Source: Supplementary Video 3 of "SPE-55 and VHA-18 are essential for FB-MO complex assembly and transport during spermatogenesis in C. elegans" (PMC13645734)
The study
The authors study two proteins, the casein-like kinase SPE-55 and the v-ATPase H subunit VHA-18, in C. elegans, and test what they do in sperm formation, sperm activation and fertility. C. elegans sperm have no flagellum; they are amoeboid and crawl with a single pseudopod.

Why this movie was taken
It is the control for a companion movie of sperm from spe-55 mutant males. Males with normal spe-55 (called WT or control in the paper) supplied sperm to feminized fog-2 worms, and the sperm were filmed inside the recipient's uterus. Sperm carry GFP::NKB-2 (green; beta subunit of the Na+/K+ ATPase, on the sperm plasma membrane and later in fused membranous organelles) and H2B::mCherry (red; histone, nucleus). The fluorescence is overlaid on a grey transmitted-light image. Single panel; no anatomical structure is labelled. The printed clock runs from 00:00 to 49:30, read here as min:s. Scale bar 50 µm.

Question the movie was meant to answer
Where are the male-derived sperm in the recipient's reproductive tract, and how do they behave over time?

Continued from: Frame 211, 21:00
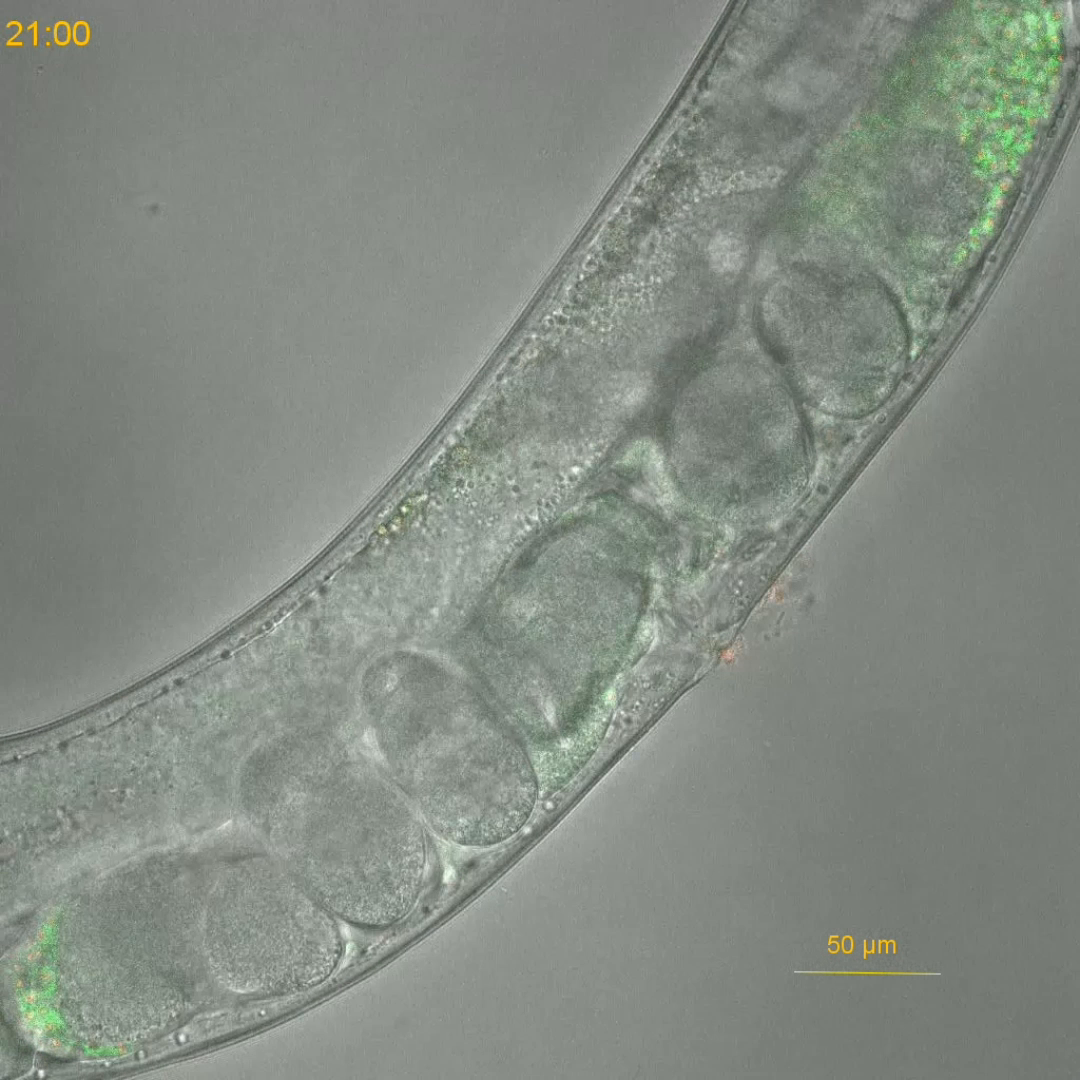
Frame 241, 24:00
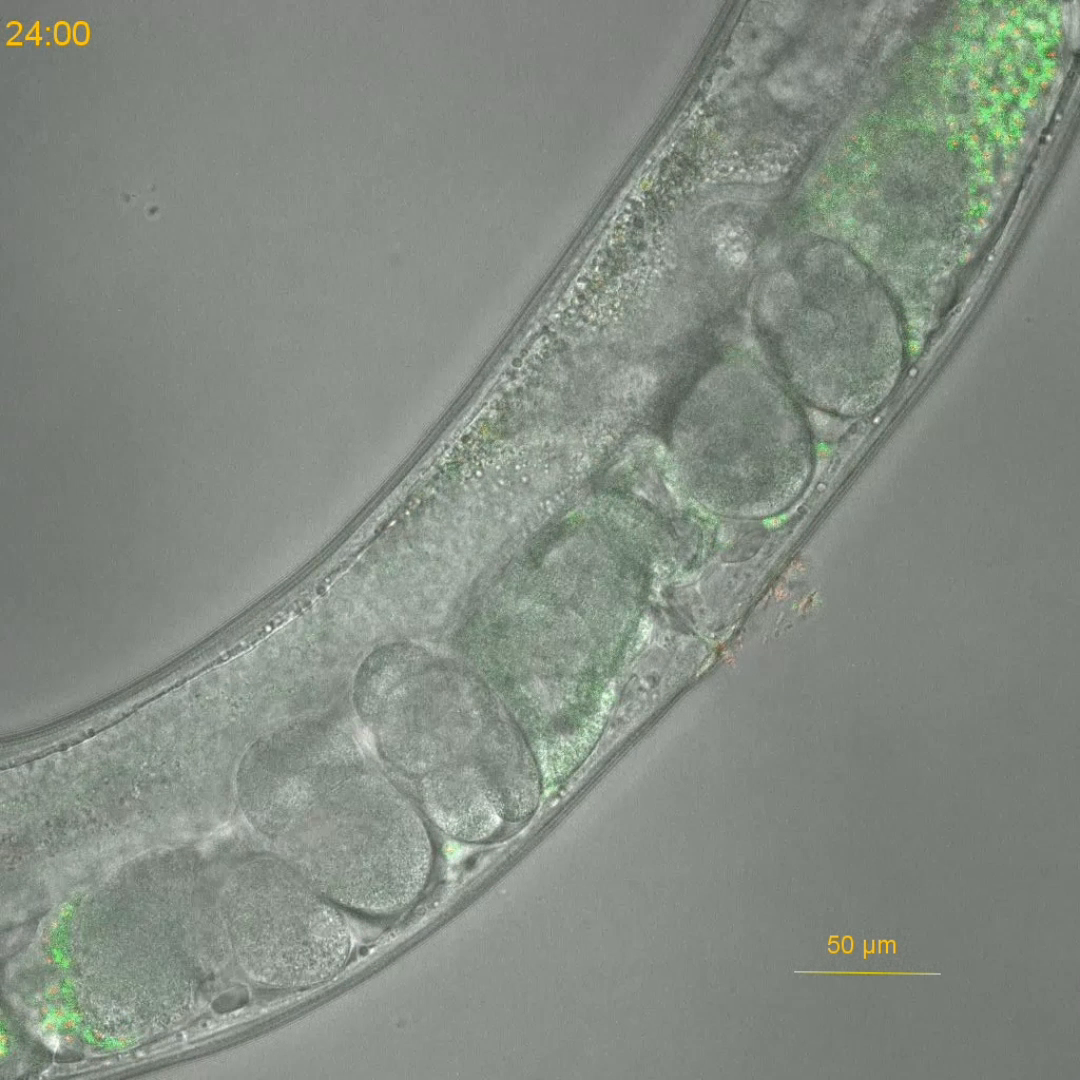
A small group of sperm is probably crawling through the wall-side crevice between the two upper-arm eggs. GFP::NKB-2 with H2B::mCherry appears in this gap by 22:00, then shifts about 14 µm toward the vulva by 24:00 (about 7 µm/min, if these are the same sperm) while both eggs barely move. Neighbouring sperm beside the uppermost egg and at the vulva-facing end of the next hold still, which argues against bulk flow. This group heads away from the nearby store, so crawling is not always homeward; focus still limits certainty.

In the lower arm, a second sperm population appears from about 23:00 beyond the tissue boundary behind the newest egg, and grows by 24:00. The spermatheca should lie there, so its store is probably refilling after ovulation, or a part that kept its sperm is coming into view. The newest egg, now about 7 µm nearer the vulva, keeps its own sperm cap in the uterus. This repeats the 00:00 layout: a compact mass in the spermatheca and a layer on the nearest uterine egg.

The older embryo now shows at least three blastomeres, a larger one and two small ones toward the wall, restoring my 12:30 inference. The younger embryo remains undivided, and the upper store persists.

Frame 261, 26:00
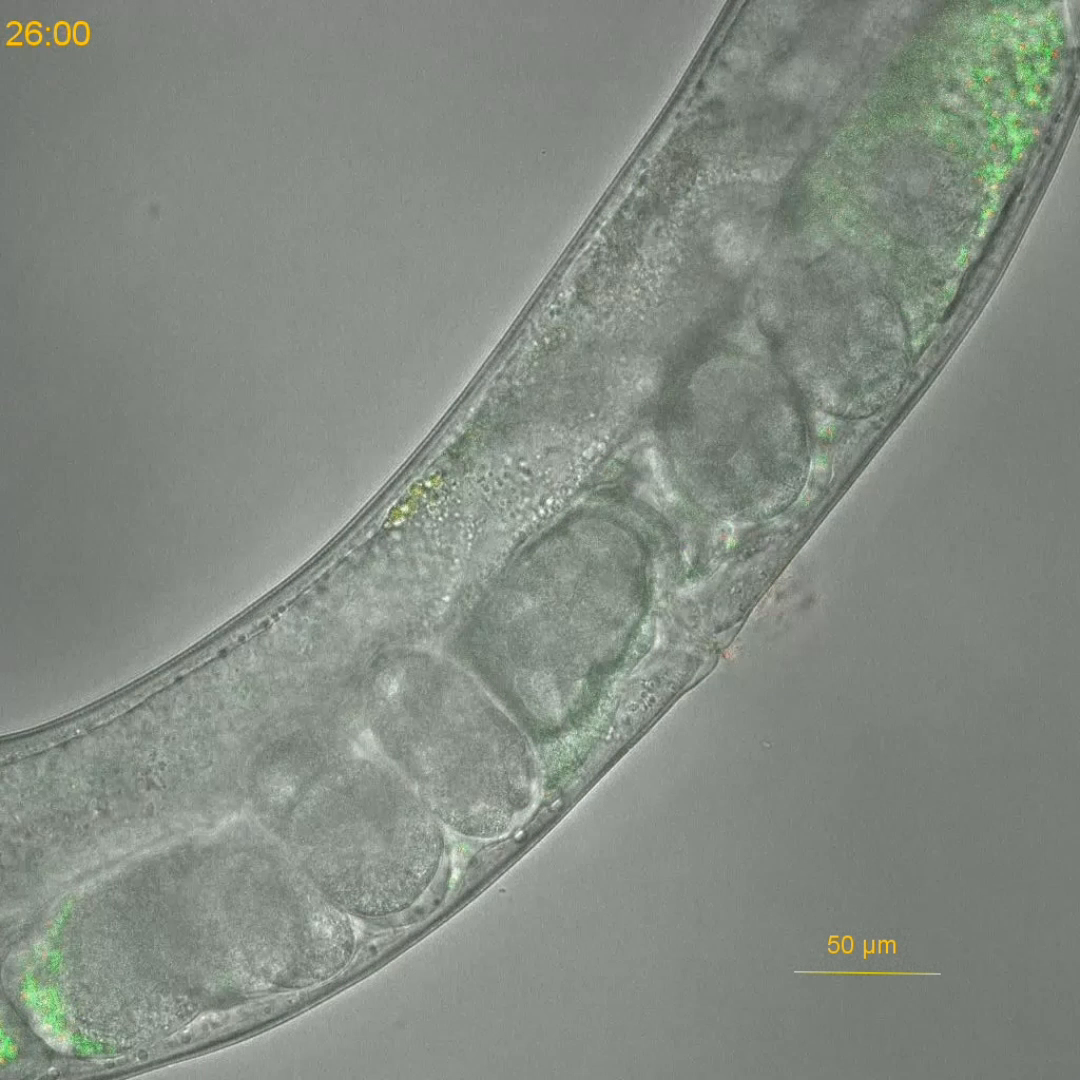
Sperm mostly hold their stations over these two minutes. The group between the two upper-arm eggs stays in place until at least 25:30, so if it crawled there earlier, it has now paused or lodged. Its drawn-out appearance at 26:00 coincides with a strong focal shift. Sperm beside the vulva and in the wall-side gap between the lower embryos also stay put, and the upper store persists.

In the lower arm, a dark boundary separates two populations: the GFP::NKB-2 cap on the newest egg and a bright, compact mass beyond it. The boundary is probably the closed spermatheca-uterine valve, with a refilled store behind it and sperm still waiting in the uterus in front. The cap becomes a smoother crescent displaced about 6 µm toward the spermatheca at 26:00, in the same frame as the focal shift, so this need not be movement of the egg.

The younger embryo shows a rounded main profile beside a smaller lobe at 26:00. First cleavage is plausible, but a boundary seen only as focus changed does not establish it.

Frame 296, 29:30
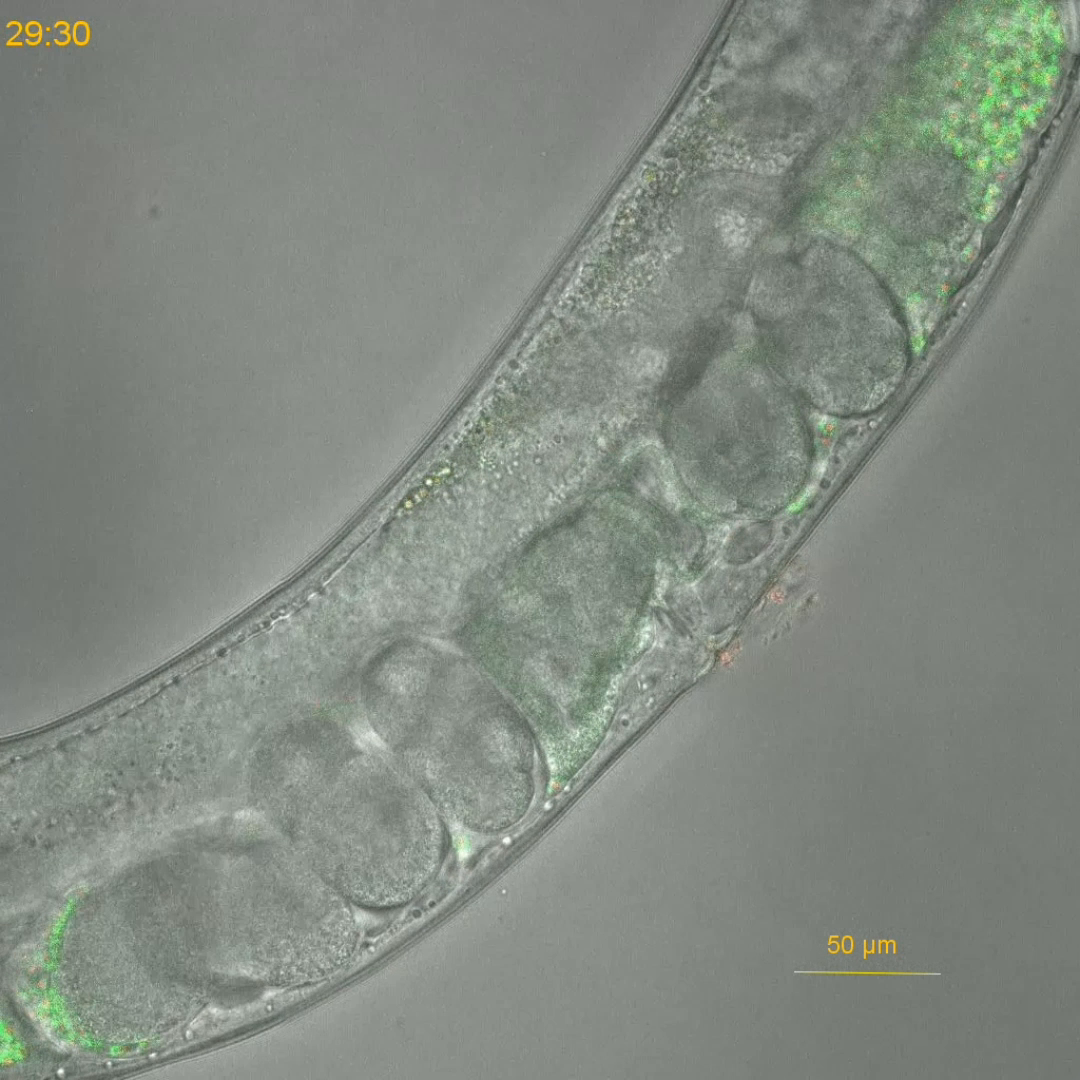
The sperm stay lodged in the same niches while the embryos beside them develop. The group between the two upper-arm eggs holds its place throughout. A second one, along the vulva-ward egg's wall-facing edge, appears about 20 µm from an earlier cluster by 27:30, as focus shifts, so it is probably different sperm coming into view. It then moves only about 4 µm toward the upper store and draws out along the egg by 29:30, which could be slow crawling.

In the lower arm, the compact mass behind the valve boundary slowly enlarges in view, while the GFP::NKB-2 cap thins into a narrow crescent around the newest egg's rounded end. Some H2B::mCherry nuclei lie in the pocket between crescent and boundary. Sperm passing from the uterus back into the spermatheca would explain both trends, but none is seen crossing, and focus contributes.

The older embryo now shows three rounded clearings, probably interphase nuclei, which strengthens the case for three or more blastomeres. The younger embryo keeps its smaller lobe through 28:30 despite the focal shift, making first cleavage likelier, but the boundary softens by 29:30, so it stays unproven.

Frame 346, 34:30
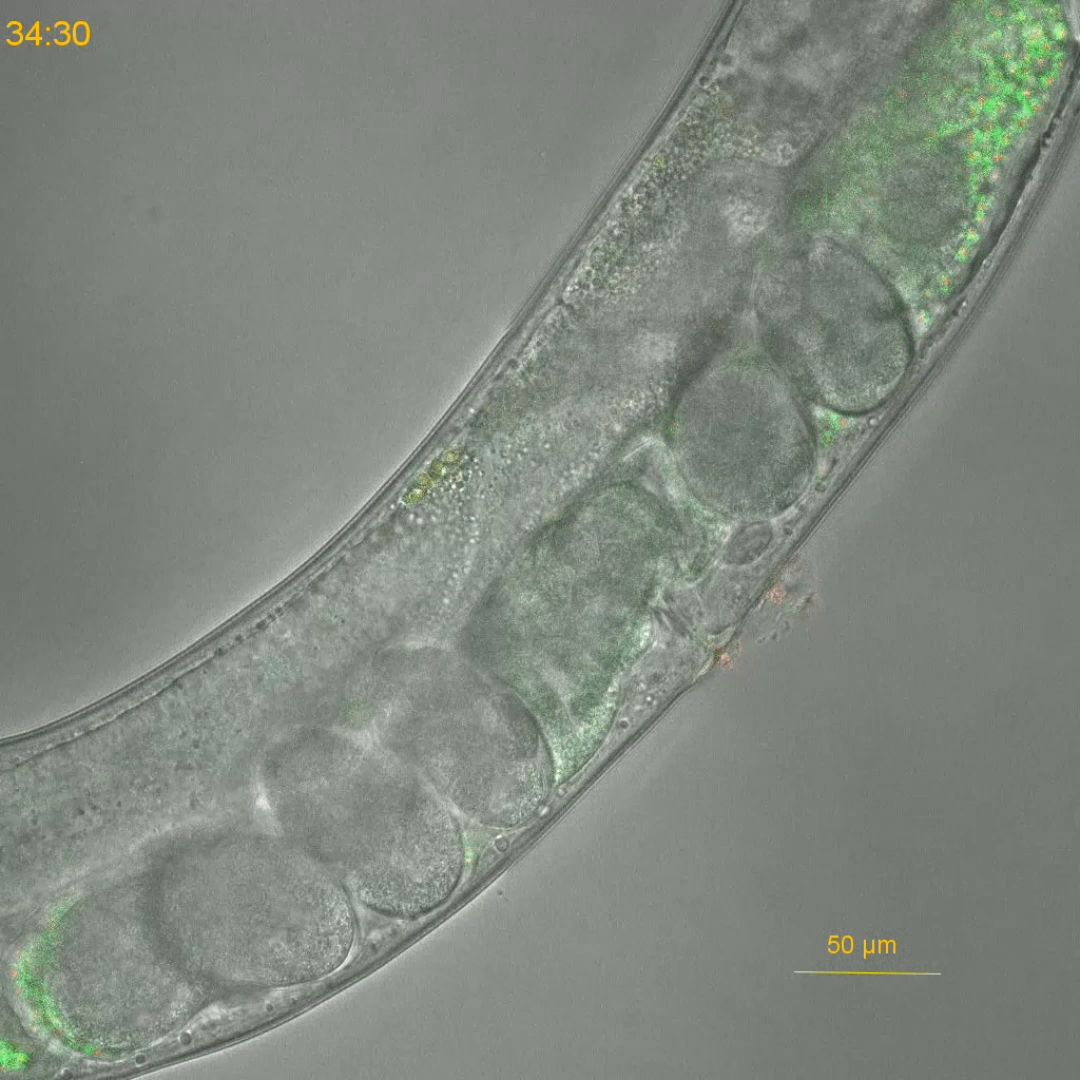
The younger lower-arm embryo has probably now completed its first cleavage. A rounded clearing, most likely a nucleus, sits in its inner half rather than at its middle by 31:00. From 32:00 a boundary separates this nucleated half from a smaller wall-side cell, and the notched waist remains at 34:30, as expected of AB and P1. Because the nucleus is already round when the boundary appears, division may have finished somewhat earlier, outside the plane. By 34:30 the clearings fade in both embryos; mitotic entry is possible, but focus has shifted.

The sperm stay in their niches: the groups between the lower embryos and between the upper-arm eggs persist. The cluster on the vulva-ward upper egg is gone by 34:30. It could have crawled to the brighter gap group, but no track links them.

In the lower arm, the compact store behind the valve boundary persists, and the newest egg rests in the uterus with its GFP::NKB-2 cap. The cap broadens and lies nearer the spermatheca at 34:30, in one step with the focal change, so sectioning explains this better than the egg moving back.

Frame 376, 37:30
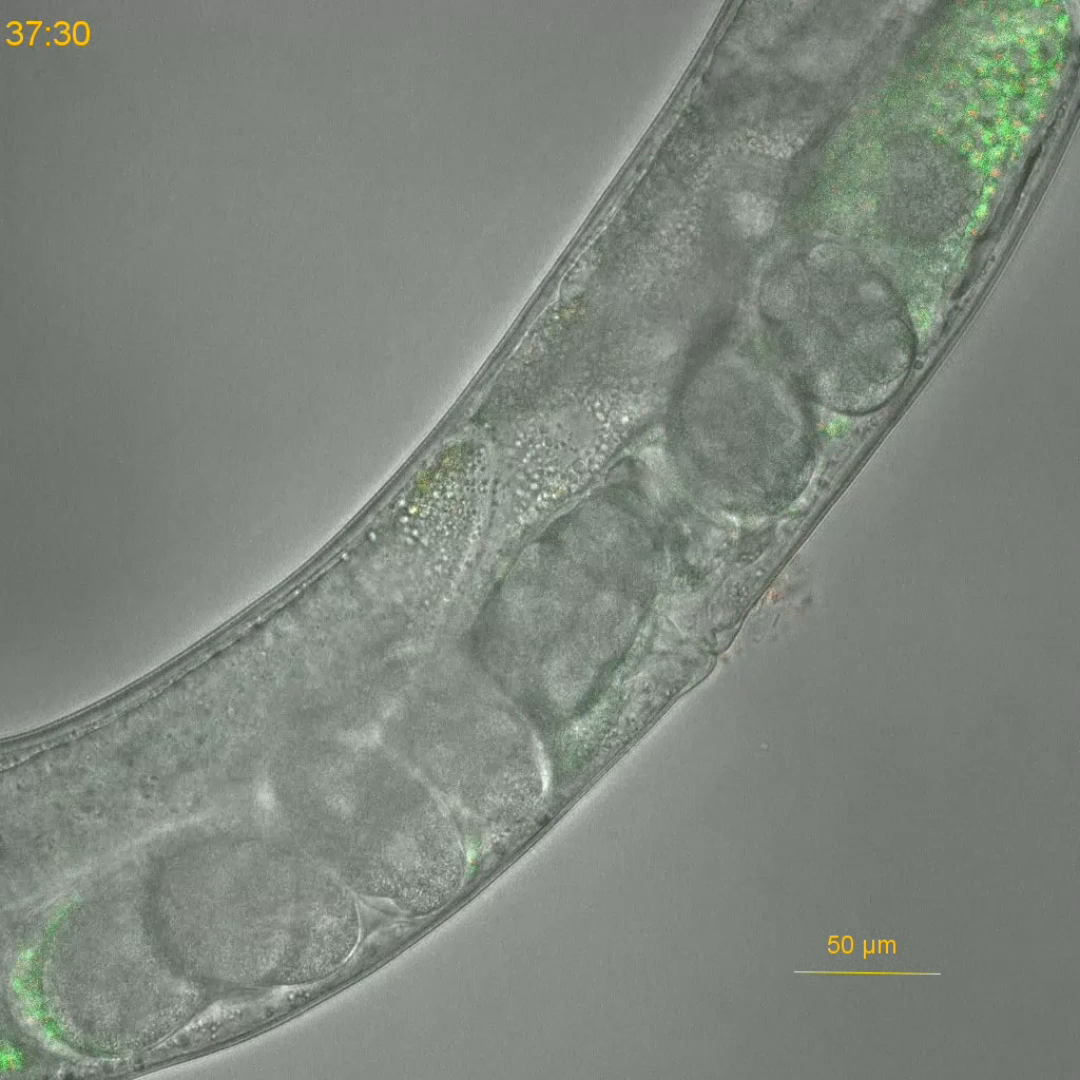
The sperm keep to their niches while the embryos around them develop. The group between the two upper-arm eggs draws out about 9 µm toward the vulva by 35:30, then is compact in the gap again by 37:30. The neighbouring embryo's internal boundaries change as focus shifts, so this looks more like different sperm being sectioned than a crawl out and back. The sperm spot between the lower embryos also persists. The band near the vulva thins without any visible departing sperm.

In the lower arm, the GFP::NKB-2 cap breaks into clusters and fades at one end, but its outer edge barely moves. These sperm are probably redistributing locally in the pocket behind the newest egg. Beyond the boundary, the compact spermathecal mass stays, ready for the next oocyte.

The uppermost clear embryo now shows several blastomeres with deep clefts, at least two holding rounded, nucleus-like clearings, which strengthens the case that it is multicellular. Its vulva-ward neighbour shows no internal boundaries, weakening my 20:30 suggestion that it is multicellular too. The younger lower embryo shows two clearings at 37:30, one in the larger inner part and one in the granular wall-side part, as expected of nuclei in AB and P1.

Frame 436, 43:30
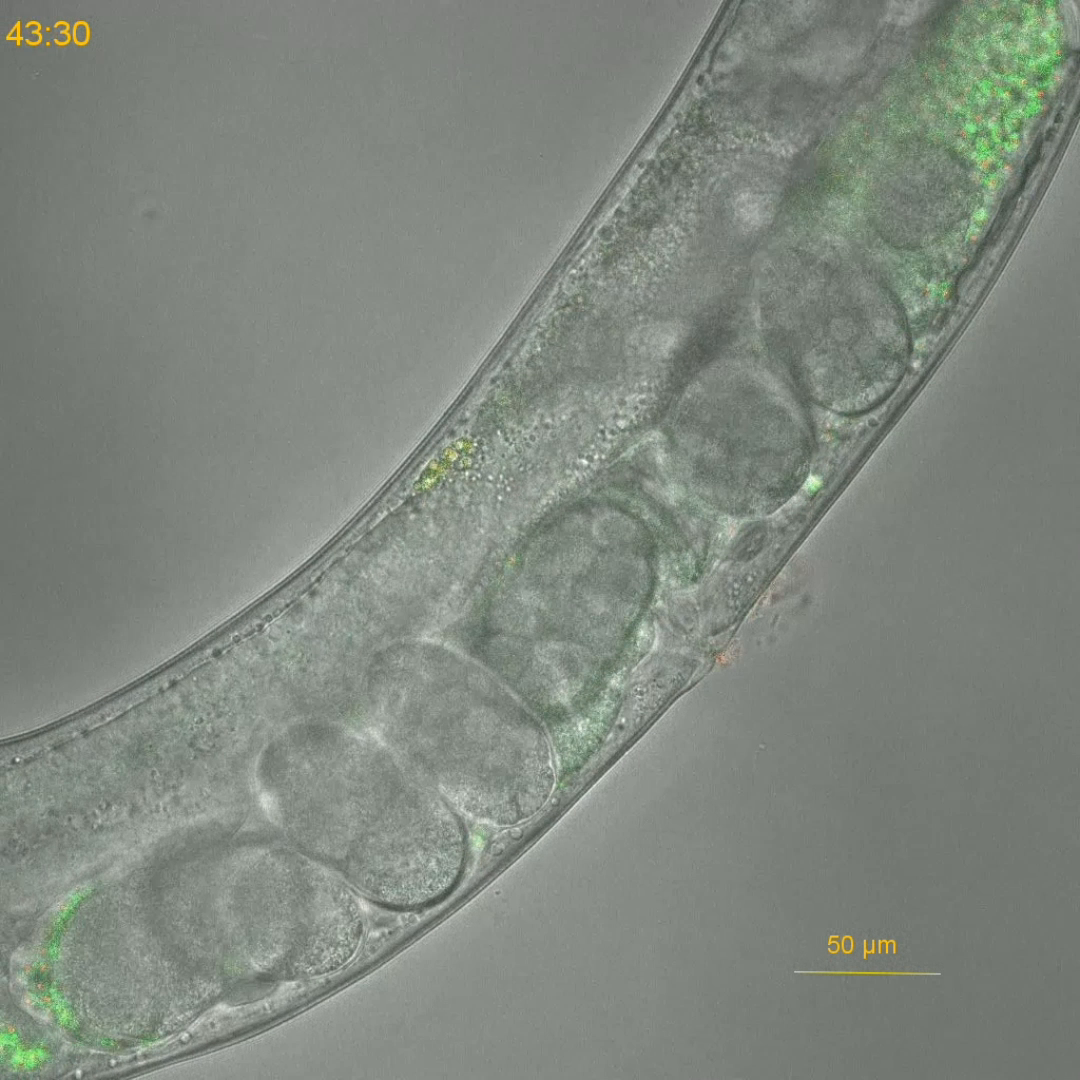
The sperm population stays where it was stored, while a few sperm may be shifting along a crevice in the upper arm. The group between the two upper-arm eggs dims to a few H2B::mCherry nuclei by 43:30, while a GFP::NKB-2 cluster about 20 µm nearer the vulva brightens and compacts. Sperm strung between the two at 40:30 would fit crawling along the egg, but that cluster was already present at 38:30 and hardly moves, so refocusing onto resident sperm is as likely.

The band near the vulva is broad again, so its thinning at 37:30 was probably not departure. In the lower arm, the compact spermathecal mass persists behind the boundary, and the cap on the newest egg is again a narrow crescent with nuclei in the pocket behind it. Its small shift of about 5 µm follows focus and egg shape; the egg itself stays parked in the uterus.

The embryo beside the vulva now shows several rounded compartments, so it is probably multicellular. The younger embryo is clearly two-celled: from about 42:30 a boundary runs across it between a larger inner cell and a granular wall-side cell, with a notch at its edge. This supports the first cleavage inferred at 32:00.

